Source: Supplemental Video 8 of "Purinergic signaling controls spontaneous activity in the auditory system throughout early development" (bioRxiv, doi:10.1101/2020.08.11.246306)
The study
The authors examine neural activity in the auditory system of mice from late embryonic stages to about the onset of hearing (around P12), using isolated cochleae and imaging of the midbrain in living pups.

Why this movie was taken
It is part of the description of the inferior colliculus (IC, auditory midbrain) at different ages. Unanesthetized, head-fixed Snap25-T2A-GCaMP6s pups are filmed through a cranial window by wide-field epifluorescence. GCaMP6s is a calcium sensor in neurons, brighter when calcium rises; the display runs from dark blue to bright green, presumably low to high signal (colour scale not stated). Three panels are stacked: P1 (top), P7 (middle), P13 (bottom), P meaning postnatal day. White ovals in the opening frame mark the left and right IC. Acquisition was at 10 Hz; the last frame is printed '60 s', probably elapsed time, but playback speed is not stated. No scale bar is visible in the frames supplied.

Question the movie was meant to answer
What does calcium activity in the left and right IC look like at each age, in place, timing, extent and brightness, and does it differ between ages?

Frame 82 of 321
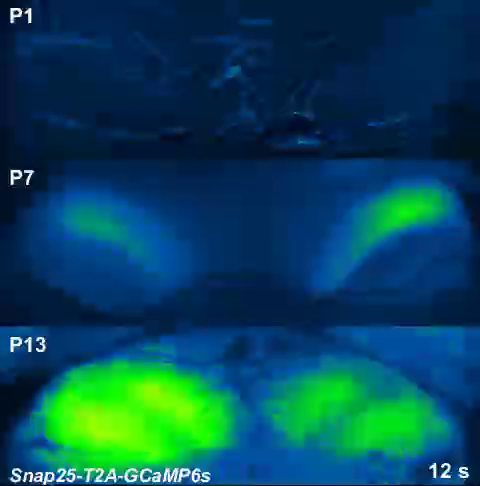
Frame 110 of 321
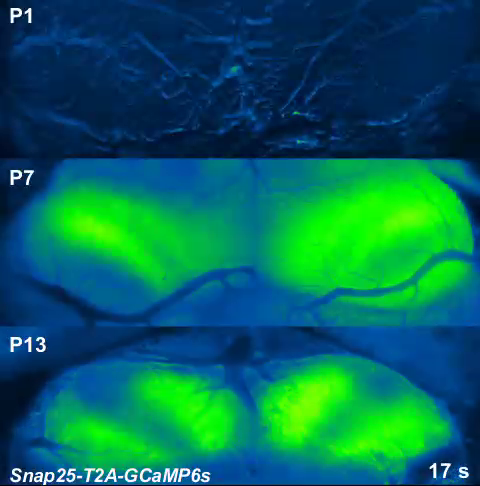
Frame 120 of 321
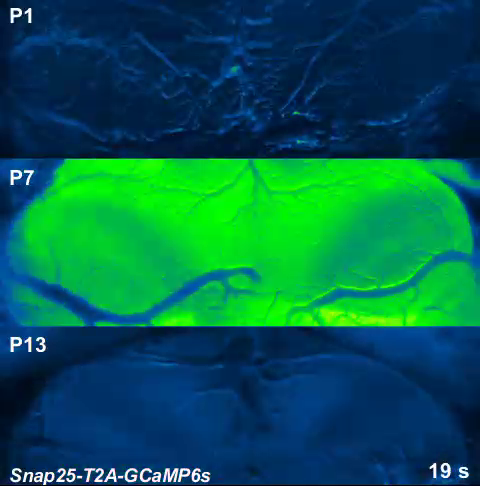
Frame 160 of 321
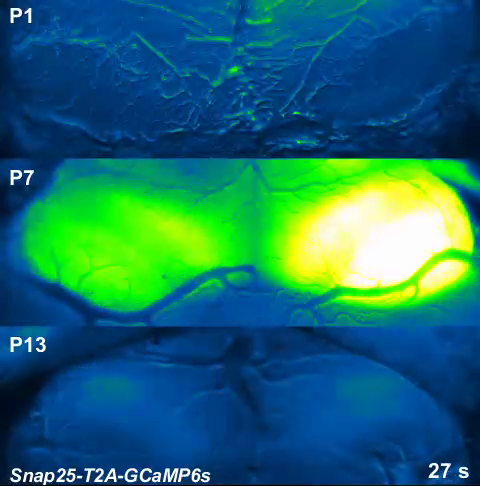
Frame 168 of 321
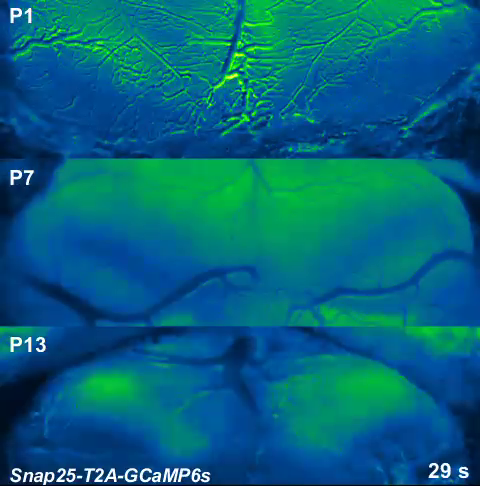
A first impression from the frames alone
The zone skipped by widely split two-band events becomes the core of later one-band events. Seen: a small anterolateral zone of the left IC stays dim while neurons on both sides of it fire strongly (frames 147, 229 and more weakly 275). The same zone holds the strongest response in the final event (frames 302-321), close to the single band at frame 82. Known: in hearing mice, tuning rises in both directions away from a low-frequency strip in the dorsal IC (PMC6834370). Inferred: single-band and two-band events may form one continuum, with the band splitting and the branches moving apart as the cochlear source moves away from the low-frequency end. A mirror-image frequency layout would then be readable from spontaneous activity before hearing starts. The repeated gap also argues against damaged or unlabelled tissue, because the zone fires well later.

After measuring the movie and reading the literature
Split midbrain activity bands mirror a future hearing map
In one week-old mouse that cannot yet hear, a patch of auditory midbrain that stays dim between two bright bands in some spontaneous bursts is the bright centre of others, which fits the mirror-image pitch map that others have already described at this age.

Two tests that the interpretation needs cannot be run here: tone maps in the same animal after hearing onset, and knowledge of where in the cochlea each burst began. What follows is about geometry in one P7 pup, with three further pups for comparison.

The observation is real. A patch of the left inferior colliculus stays dim between two active bands, with its minimum at nearly the same pixel in frames 147, 229 and 275. At frame 147 it reads 79 against 380 and 556 on its flanks; the contrast is weaker at 229 and much weaker at 275. Over 19 sampled event times, the patch is dimmer than both flanks in 7, brighter than both in 7, and between them in 5. It rests at a normal level and is very bright at frame 313, so it is not dead or unlabelled. "Later" is not meaningful, since it is also a band core at frames 34, 86 and 96.

The proposed continuum has moderate support. As the posterolateral band lies further out, so does its partner (left rho -0.80, 12 pairs; right -0.64, 11 pairs). A simulated fixed bump gives the opposite trend, and a constrained permutation supports the result. Against this, a looser pairing rule found nothing, the correlation matrix gave no clear mirror pattern, only 6 of 23 pairs have a true dip between bands, and 5 of 20 timed pairs differ by more than one frame. Two of the three headline events could not be timed. In Video 9, single and paired bands appear in 3 of 3 pups, but the trend is nominally significant in only 1 of 4 testable sides.

The likeliest cause is a mirror-image frequency map with a low-frequency strip in the middle. That cause is inferred, chiefly from other papers. Overlapping independent bursts explain some events, and inhibition of the strip cannot be excluded.

The source paper shows single and paired events (Figure 9B; Figure 11) and calls them isofrequency domains, without discussing one band against two in the passages read. The nearest paper opened, PMC8079389, reports single medial and dual lateral bands before hearing, dual correlation bands that shift with the seed at P6, and two mirror-symmetrical domains recovered from spontaneous activity. PMC6834370 links the low-frequency reversal to the prehearing bands.

The reader saw correctly and inferred a published idea. Only unequal travel of the two branches might be new, and one compressed minute cannot establish it.

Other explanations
1) Dead, unlabelled or vessel-shadowed patch: excluded as sole cause (<2%). Resting level 43 against 49 and 53; 682 at frame 313.
2) Independent sources that overlap in time: fits frame 33 (about 3 frames apart) and may explain the 5 of 20 P7 pairs differing by more than a frame; does not fit the 15 of 20. About 8% as the general account, certain as an occasional contributor.
3) Inhibition of the strip: calcium cannot show it. The gap is above its own baseline at frame 147 (79; midline 57), so no dip below rest is seen. Not excluded as a contributor, 10-15%.
4) Display, compression, scatter or peak-finder artefact: intensity decoding is monotonic; the fixed-bump simulation gives the opposite trend; scatter could still inflate shoulder pairs. <3% for the gap itself, about 10% for the size of the curve.

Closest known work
PMC8079389 (Nat Commun 2021), nearest; passages opened, its figures not seen. Same: SNAP25-GCaMP6s widefield IC before hearing; events are a single band medially or dual bands laterally; at P6 a medial seed gives one correlation band and lateral seeds give dual bands that shift laterally; diffusion maps show two mirror-symmetrical domains matching the tonotopic reversal. Differs: no single-event gap described in the passages read. Left as new: at most unequal travel of the two branches.
PMC6834370 (eLife 2019), passages opened: lowest-frequency band between two reversed gradients in hearing mice, explicitly linked to the prehearing bands of Babola et al. 2018 and to double bands at P15.
PMC10298803 (PLoS Biol 2023), passages opened: P7 event position along the future tonotopic axis and P14 tone profiles; does not address the gap in the passages read.
PMC7015667: listed only, not opened. Babola et al. 2018: not found, not read.

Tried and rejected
Axis correlation matrix: no clear anti-diagonal; dominated by the main band and global events, so it gave no support. Outermost-band pairing: no significant trend in any panel printed (output cut off before GOF right finished). The rule then added (PL main peak at or above 0, AM band below -15, at least 20 px apart) is post hoc; its constraint and detector bias were checked by constrained permutation and a fixed-bump simulation, which do not explain the P7 trend. Timing of frames 229 and 275 failed. Frames 1-20 are a held title frame; a vessel-contrast shift near frame 290 was kept out of the baseline.

